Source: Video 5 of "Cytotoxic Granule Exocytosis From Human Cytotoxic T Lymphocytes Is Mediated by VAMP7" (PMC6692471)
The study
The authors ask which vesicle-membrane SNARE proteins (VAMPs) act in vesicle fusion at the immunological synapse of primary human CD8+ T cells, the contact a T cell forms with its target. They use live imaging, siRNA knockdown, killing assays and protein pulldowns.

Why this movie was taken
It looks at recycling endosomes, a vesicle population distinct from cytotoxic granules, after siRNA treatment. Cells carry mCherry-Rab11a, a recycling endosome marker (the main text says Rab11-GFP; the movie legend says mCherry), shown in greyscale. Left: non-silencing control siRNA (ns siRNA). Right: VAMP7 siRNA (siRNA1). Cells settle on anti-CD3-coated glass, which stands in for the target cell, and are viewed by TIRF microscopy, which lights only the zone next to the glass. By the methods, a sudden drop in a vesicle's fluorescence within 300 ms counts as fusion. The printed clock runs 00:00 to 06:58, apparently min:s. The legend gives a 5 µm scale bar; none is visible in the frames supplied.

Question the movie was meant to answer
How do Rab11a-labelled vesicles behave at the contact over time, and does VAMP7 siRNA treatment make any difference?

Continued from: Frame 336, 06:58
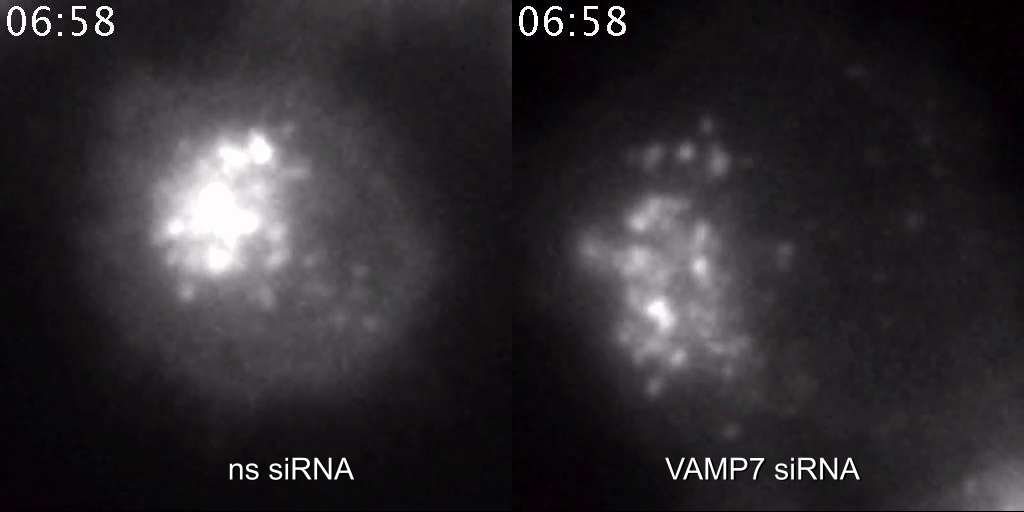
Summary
When a human CD8+ T cell contacts anti-CD3, T-cell receptor signalling generally remodels actin and draws the centrosome toward the contact. Rab11a recycling endosomes come with it and return internalised cargo to the plasma membrane. The control's first second (00:00–00:01) probably shows endosomes deeper in the cell, before a switch to TIRF at about 00:02; the VAMP7 siRNA cell only loses its endosomes from view at 00:02 and shows them again by 00:03.

The VAMP7 siRNA cell, already broadly attached with endosomes at its contact, gathers more and builds an off-centre arc with a dominant focus by 00:54. That focus brightens by 01:39 and opens into many puncta by 03:16. The control attaches narrowly at first and spreads mainly between 01:02 and 02:32. Its main pool arrives at 02:46–03:16 and is a compact, saturated core by about 03:33. Arrival in place, with little further spreading, suggests descent of a pericentrosomal compartment, although the centrosome is unlabelled.

Both pools then stay at the contact and rearrange. The control's loosens by 05:53, repacks by 06:37 and frays again by 06:58. Outside both pools, individual endosomes dock for seconds to tens of seconds, and many then vanish within about a second.

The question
The movie answers partly. Rab11a endosomes accumulate at the contact, remain mobile and form a persistent off-centre pool in both cells (00:54, 03:16, 05:00, 06:58), so VAMP7 siRNA treatment did not abolish delivery in this cell. The siRNA cell had endosomes at its contact earlier and held a looser pool, but attachment, expression and cell-to-cell variation could explain both differences.

Fusion-like losses occur in both cells. Stationary puncta vanish within one step of about 1.2 s in the control (03:43, 05:58) and in the siRNA cell (00:11, 00:33, 00:41, 02:08, 05:09). One criterion applied to both cells picks out about thirty such losses in each, some of which may be sideways hops. This is consistent with recycling-endosome fusion continuing after VAMP7 siRNA, and other work in cytotoxic T cells names VAMP8 as the vesicle SNARE for that step (PMC5241346). It is not proof: steps this long cannot show a 300 ms drop, withdrawal or a hop could look alike, the control's saturated core hides events, and residual VAMP7 is unknown. Rates cannot be compared from one cell each.

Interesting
1. At some losses the label briefly spreads around the vanishing endosome: a faint ring in the control at 05:58, a disc in the siRNA cell at 01:43. Fusion followed by diffusion in the membrane would do this; endosome-endosome fusion could explain the disc. Confidence is moderate for the spread, low for its cause. The full-rate recording (the legend gives 3942 frames, about nine per second over these seven minutes), with a pH-sensitive cargo, would decide.

2. The control packs its pool into a compact core, whereas the siRNA cell's opens into separate puncta (03:16–06:58). VAMP7 might influence endosome clustering or homotypic fusion. Confidence is low, with one cell each and a saturated control. Pool area could be measured in unsaturated images of many cells, with siRNA-resistant VAMP7 as rescue.

3. The control's pool loosens, repacks and frays within about two minutes (05:00–06:58). As the core shrinks, signal around it rises, which favours opposing microtubule motors moving endosomes sideways over the whole pool lifting away. I am fairly confident of the change but not its cause. Fast volumetric imaging with a centrosome marker, then acute dynein inhibition, would test it.

4. The control spreads before its main pool arrives, while the siRNA cell gathers endosomes on an already broad footprint. A sufficiently wide contact may be needed for the centrosome to approach. Confidence is low to moderate, since landing times are unknown. Imaging actin, centrosome and Rab11a from first touch, on micropatterned anti-CD3 spots of different sizes, would test it.

